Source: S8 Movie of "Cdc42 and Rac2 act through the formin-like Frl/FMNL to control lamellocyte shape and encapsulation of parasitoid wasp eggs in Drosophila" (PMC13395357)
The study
The authors examine the actin cytoskeleton and shape of lamellocytes, very large flat immune cells that Drosophila larvae make in response to parasitoid wasp eggs. They use lamellocyte-targeted RNAi against candidate actin regulators, driven by Tep4-Gal4, together with live and fixed imaging.

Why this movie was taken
It is part of the RNAi candidate screen. Larval lamellocytes depleted for Cpa, a capping protein subunit that binds the fast-growing ends of actin filaments and restricts addition or loss of actin monomers, were filmed ex vivo by confocal microscopy. The single grey channel is Lifeact-GFP, which reports F-actin. There is one panel, with no control beside it. The printed clock runs from 00:00 to 29:54 min:sec over 157 frames, so about 11.5 s per frame if evenly spaced. Scale bar 10 µm. The methods describe live imaging on Concanavalin A-coated chambers; the caption does not state the surface, the exact RNAi line or whether frames are single planes or projections.

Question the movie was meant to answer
How is F-actin organised in lamellocytes depleted for Cpa, and how does it change over time?

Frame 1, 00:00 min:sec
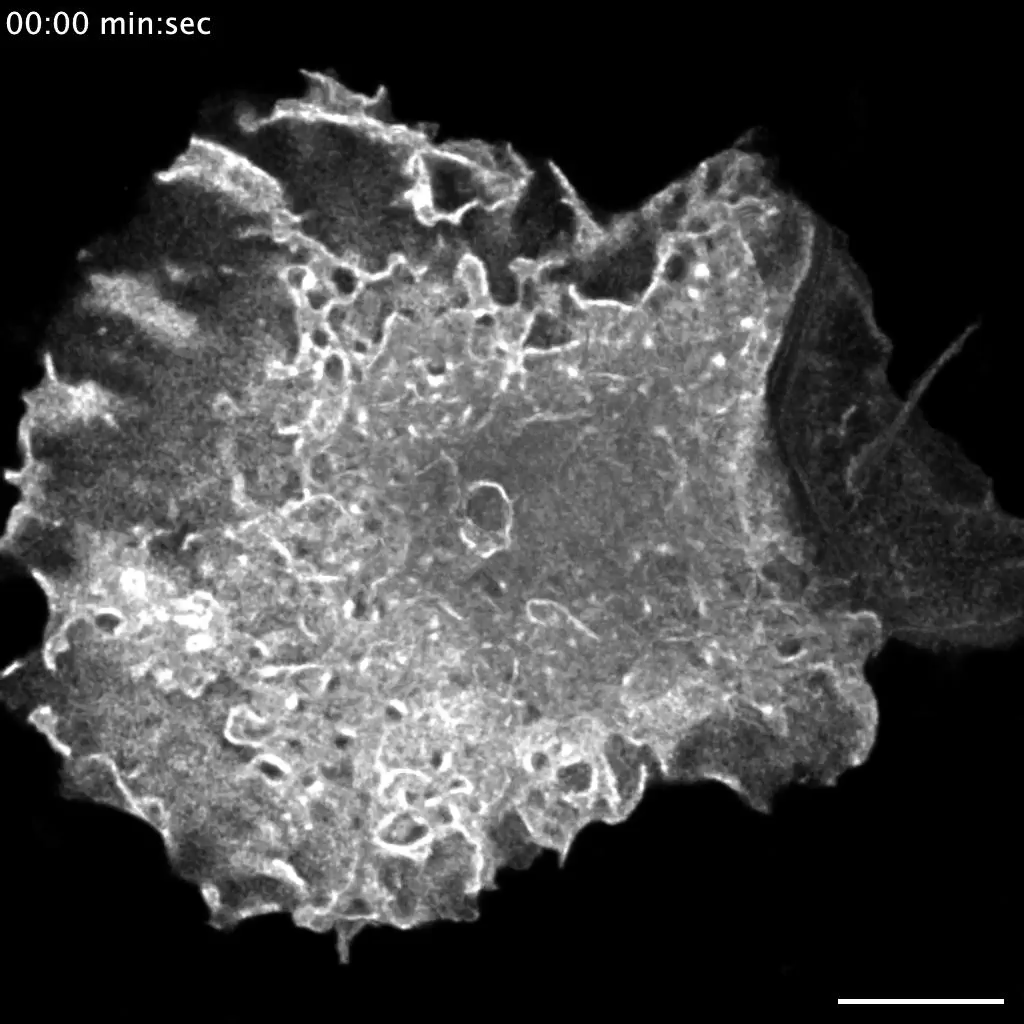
A lamellocyte is a very large, flat immune cell that helps wall off wasp eggs, and its F-actin network supports the thin sheet it spreads over a target. Normally, actin monomers add mainly at the fast-growing barbed ends until capping protein, a heterodimer that includes Cpa, blocks them. In other cells this keeps branched networks short and dense, and losing capping tends to favour longer filaments, bundles and spikes. Here Cpa is depleted, so the movie probes how actin is organised and turned over when barbed ends are less restricted.

The main cell is already well spread, about 50 µm across. Its F-actin is uneven: a fine central meshwork carries short curved bundles and closed rings, mostly 1–4 µm wide, that crowd toward one side of the cell. A ragged, actin-rich border separates this meshwork from thinner-looking, actin-poor peripheral sheet. The margin is scalloped, with bright rims, folds and a few short spikes, suggesting local protrusion between retracted or anchored points. The rings could be ruffle-derived cups, actin-coated vacuoles or gaps in the cortex; one frame cannot decide. An adjoining cell is much dimmer, from less F-actin or less reporter. Without a control, none of these features can yet be assigned to Cpa loss.

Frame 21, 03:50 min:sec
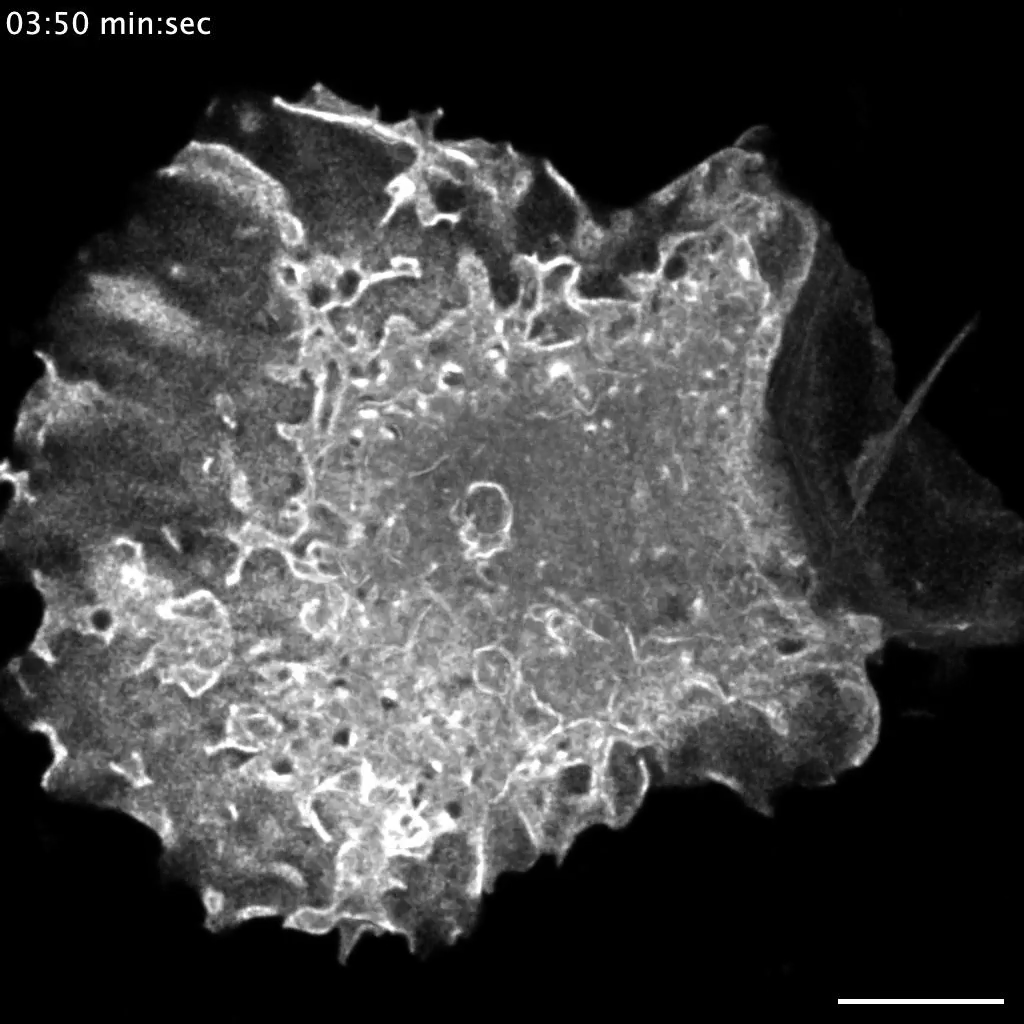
The lamellocyte rebuilds the actin inside while its margin hardly moves, gaining only about 1% in spread area, so most of this assembly and disassembly is not going into spreading. Curved bundles and loops form, change shape and vanish within about a minute or two. Near the inner border, nested loops build up by about 01:20–01:55, then shrink to short branches. In the actin-rich region beside the margin, a compact bright double bundle opens into an arch and, with an arc already below it, now outlines a patch about 4 by 6 µm. Such opening fronts probably reflect polymerisation at the rim with disassembly behind, as in actin waves or circular ruffles elsewhere, although sliding or unfolding of existing bundles is possible.

By contrast, the central ring stays in place throughout, so it probably surrounds a stable structure such as a vacuole. The rings are therefore unlikely to be all one kind. At the border, actin-rich fingers reshape locally. Depleting Cpa has not frozen turnover, but its effect on the rate cannot be judged here.

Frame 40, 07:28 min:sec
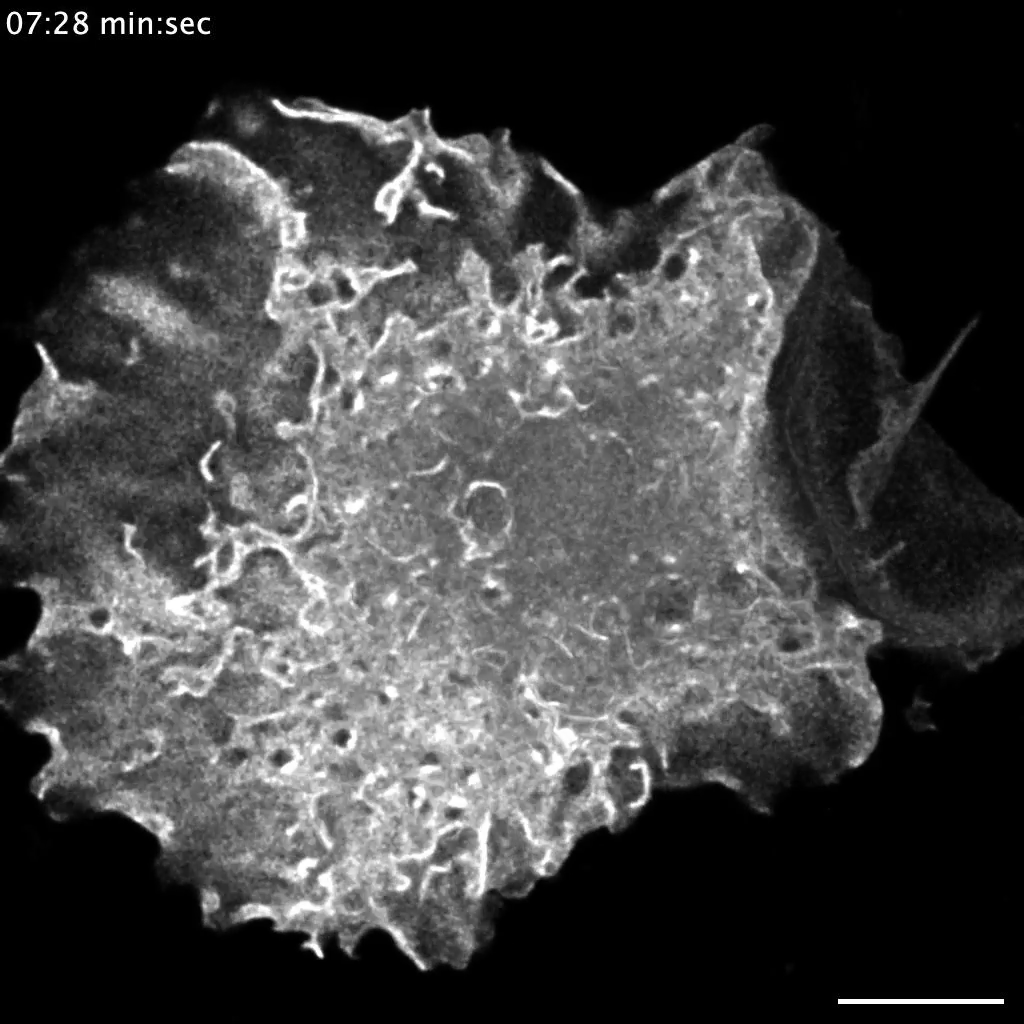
The lamellocyte keeps recycling its actin while its margin creeps outward, and several loops now give way to cables or short fragments. The patch that was opening near the margin does not travel on as a wave. Its upper arch is met by a bundle from the inner border at about 05:11–05:22, while the lower arc thickens and extends toward it. By 05:45 the arch and the arc have joined into a single curved cable about 8 µm long that links to the inner border, then thins and breaks by about 07:05. This weakens my earlier wave or ruffle reading: elongating ends that meet would fit, and so would bundles merging by crosslinking or contraction.

Elsewhere in the bundle-rich region, an actin rosette condenses into a compact mass at about 04:02–04:24 and disperses over the next minute or so. Brief contraction followed by disassembly fits, as does a burst of polymerisation.

A second ring, between the central one and the margin, opens by about 04:59 and is gone by 06:42, whereas the central ring and several actin-free holes about 1 µm wide stay put. The lasting holes are probably vacuoles or other structures that exclude actin. The thin sheet beside the border has meanwhile lost about a fifth of its diffuse F-actin, while the smooth centre has not dimmed, so bleaching alone does not explain the loss.

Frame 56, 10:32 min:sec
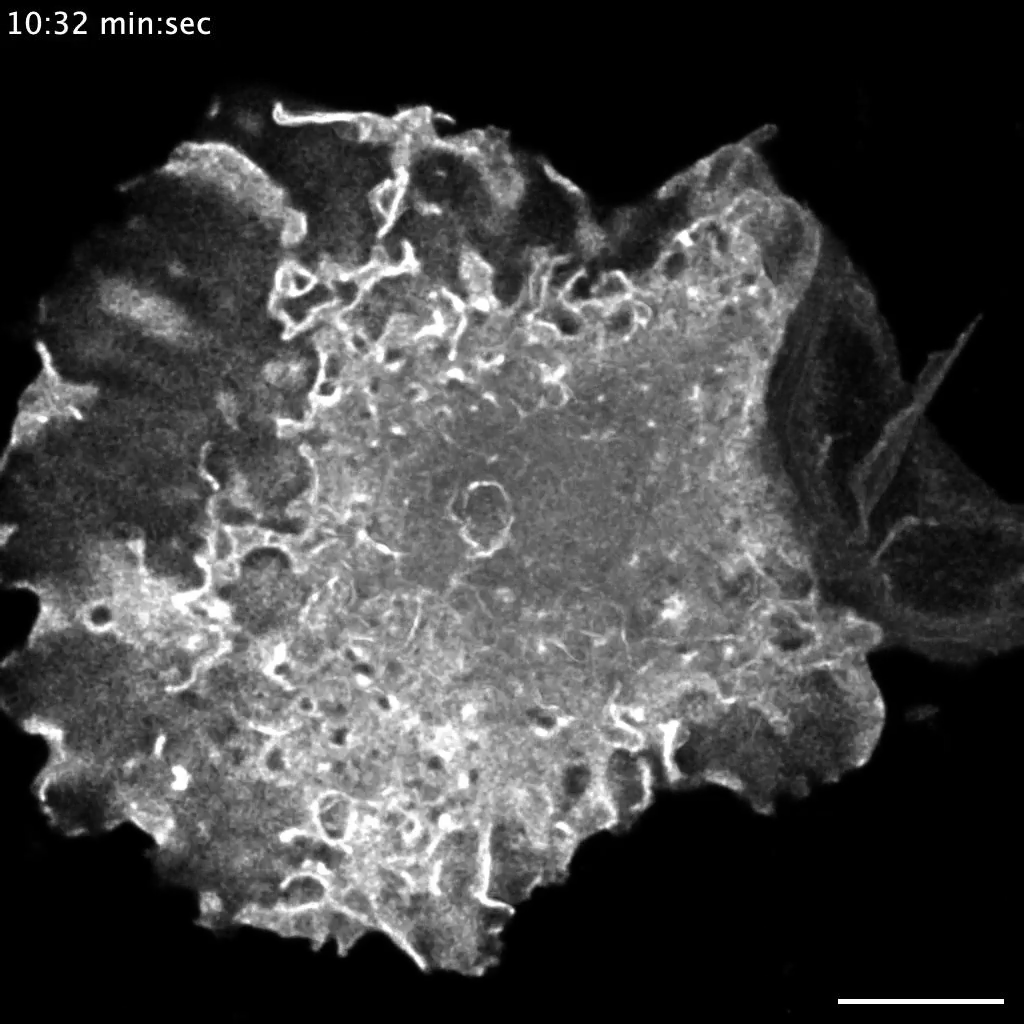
The lamellocyte goes on spreading very slowly and continues to rework its actin, with bundles now building new closed loops near the margin as well as collapsing. In the bundle-rich part of the cell, a curved bundle becomes a crescent by about 09:00, opens through 09:58 and is a closed ring about 2 µm across by 10:32. Nearby, a thick kinked bundle present at 09:00 gives way to an arch. Polymerisation along a curved edge or bending and joining of existing filaments could make these shapes; uncapped barbed ends would probably favour continued elongation, but this movie cannot show it.

Elsewhere, a cable running inward from the margin points its free tip at the loop network of the inner border, and by 10:32 a spur rises from that network toward it, leaving a gap of about 1 µm across the thin sheet. A diffuse actin-dense patch appears by 08:26 and lasts to 10:32, so not all new actin is organised into cables.

The central ring persists with its base still bright, but the bright cap on its opposite side thins, and a faint second arc flanks it. Its actin coat therefore seems to turn over around a stable structure.

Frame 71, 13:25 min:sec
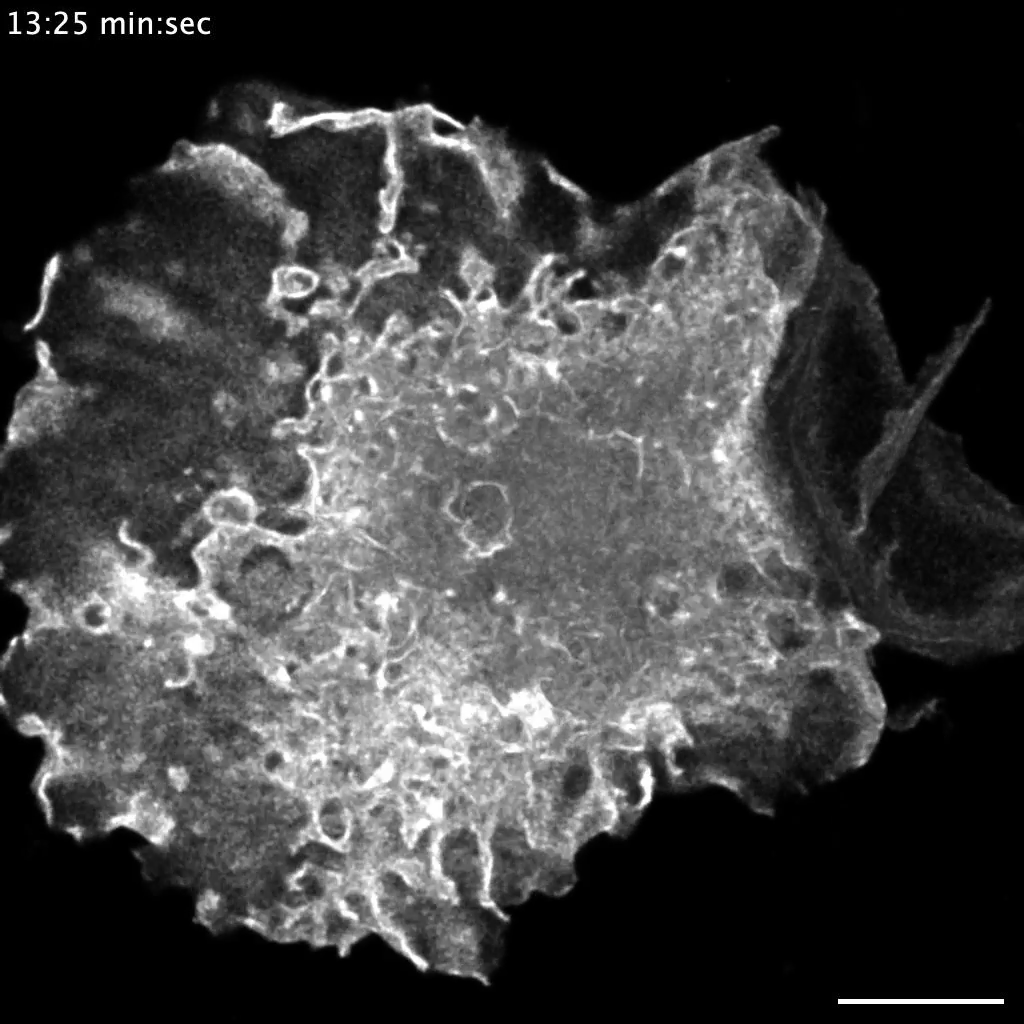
The lamellocyte keeps turning over its F-actin as its spread area slowly grows, but its loops clearly differ in lifetime. The 2 µm ring that closed near the margin by 10:32 is still there at 13:25, so my early estimate that loops last only a minute or two was too short for some. A fine oval loop in the meshwork appears by 11:53 and has opened into a curved remnant by 13:25. A lobe at the inner border rounds up into a new ring.

The cable running in from the margin straightens, and its tip briefly joins the inner loop network at about 12:39–12:50, bridging the thin sheet. The link is gone by 13:02 and the network breaks up, leaving one ring increasingly isolated. Straightening could reflect tension, and the break severing or disassembly.

Inside the smooth central meshwork, a thin curved bundle appears by 11:07 and persists, so long bundles are not confined to the border. A dense actin cluster also builds from about 11:53 and remains, unlike the earlier rosette. Less-capped barbed ends could favour such lasting assemblies, but without a control this is a guess.

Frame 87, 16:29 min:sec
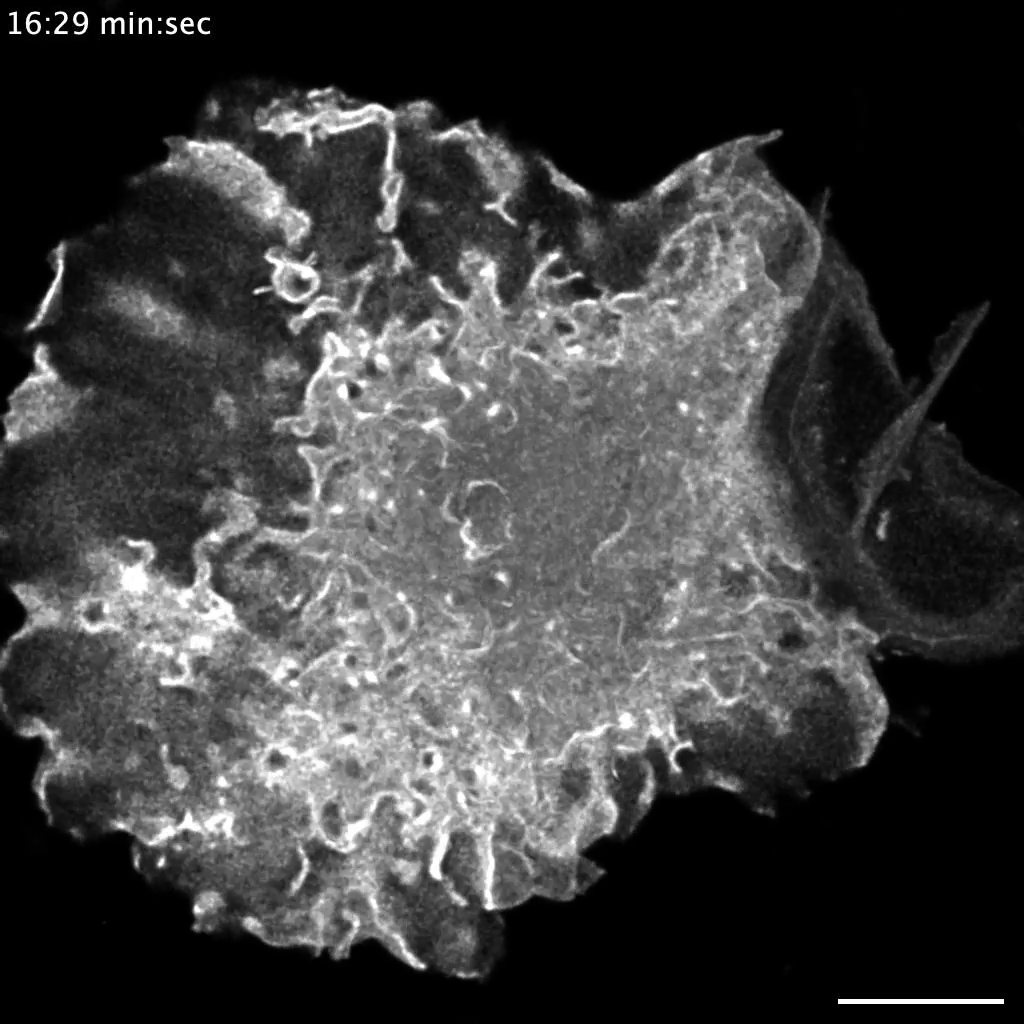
The lamellocyte repeatedly gathers F-actin into compact foci and disperses it while its margin goes on creeping outward. A dense cluster at the edge of the smooth central meshwork spreads into a diffuse patch by 13:59 and is lost by 14:22, so such clusters are not reliably lasting, as I had implied. Beside the inner border, a small spindle thickens at 14:22, becomes star-shaped at 14:57 and is gone by 15:31, just as another focus appears deeper in the bundle-rich region and frays by 15:54. These bursts of about a minute resemble the earlier rosette, and could be local contraction or brief polymerisation.

Rings again differ in lifetime. The newly rounded border ring frays into a ragged patch from 14:57, while the isolated ring persists and grows short spikes by 16:29. The 2 µm ring near the margin also holds its place, now six minutes after it closed. The central ring stays too, with one side thickened. Fine curved bundles in the central meshwork are replaced, not kept. Spikes and long bundles fit reduced capping, but a control is needed.

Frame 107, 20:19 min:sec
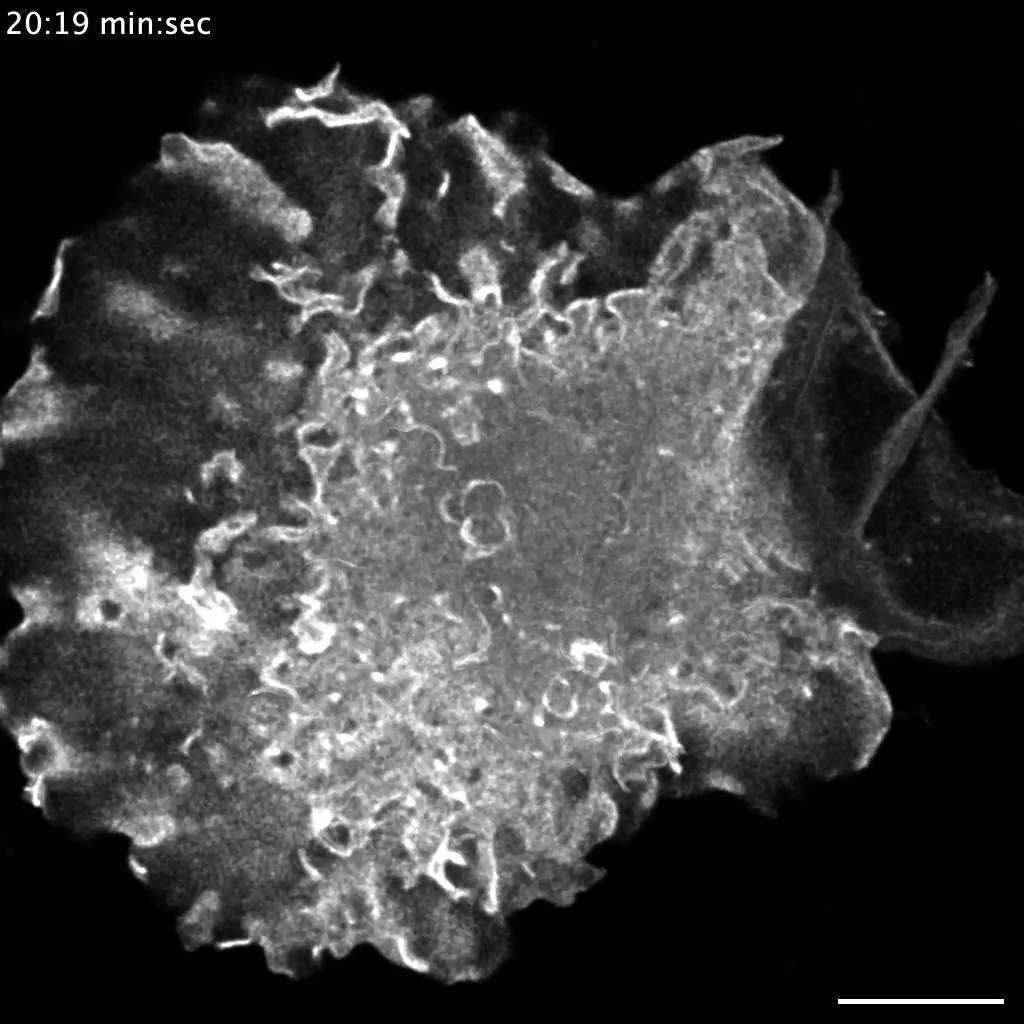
The lamellocyte still creeps outward while its F-actin loops are dismantled and rebuilt, some of them at the same sites. The isolated ring, which had outlasted its neighbours, fills with diffuse actin by about 18:47 while its outline stays closed, then opens from about 19:22 and is a set of branched cables by 20:19, so its persistence was only relative. Beside the inner border, a bright convoluted loop builds from about 19:10 to 20:19. Near the margin, the 2 µm ring widens into an open U by 18:47 and narrows again into a compact ring. That narrowing could come from contraction or from loss and regrowth of filaments, but its return to one spot suggests something there guides it.

The central ring stays in place but now contains a smaller loop in its lower half. This complicates my single-vacuole reading: actin may be assembling across the structure, or two compartments may lie side by side. Small actin-free holes near the margin persist, still favouring stable objects there.

A curved bundle in the smooth meshwork lasts a little over three minutes, then fades to fragments, so these long bundles disassemble despite Cpa depletion. An arch also forms in the actin-poor sheet by 18:58–19:10, so assembly is not confined to actin-rich regions.

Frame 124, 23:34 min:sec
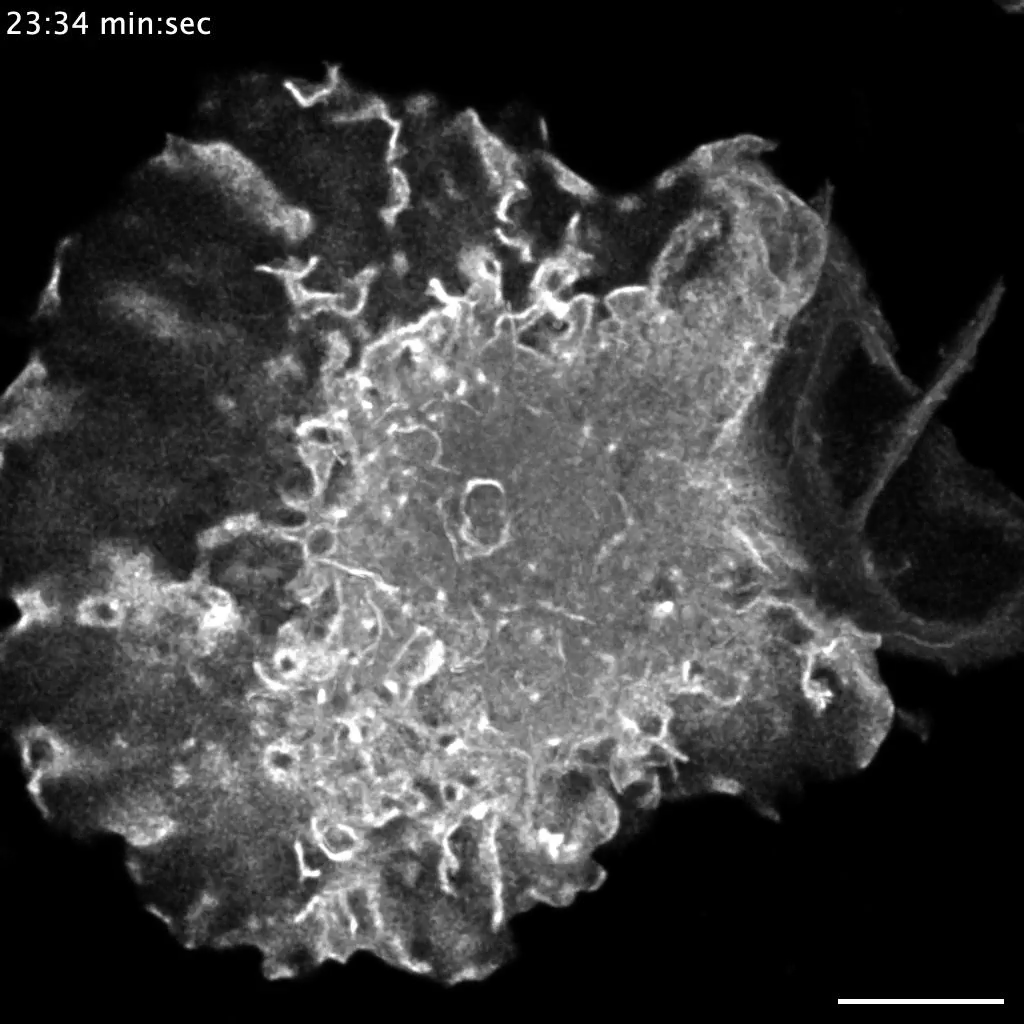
The lamellocyte's actin-rich region now contracts away from the thin sheet even though its outer margin still inches forward. The bundle-rich border draws back and sharpens, and the actin-rich area falls by nearly a tenth in three minutes, its largest loss so far, while the smooth centre keeps its signal. Loss of filaments in the sheet or their withdrawal inward would both fit.

At the edge of the central meshwork, a ring and a convoluted bundle brighten from 20:53, fuse into a ragged mass by 21:28 and peak at 22:02, then largely disperse by 23:00. Rise and fall each take about a minute, so contraction followed by disassembly and a burst of polymerisation remain equally possible. A smaller focus in the bundle-rich region comes and goes around 22:25.

Meanwhile, a short bundle rooted at the inner border lengthens and thickens to about 5 µm by 23:00, reaching inward. Elongation at poorly capped barbed ends or bundling of existing filaments could produce it. In the smooth meshwork, a curved bundle re-forms where the earlier one had faded.

The central ring loses its inner loop and is again an oval with a thickened cap, although a thin second arc still runs along one side, so a second compartment beside it is not excluded. The arch in the actin-poor sheet is gone.

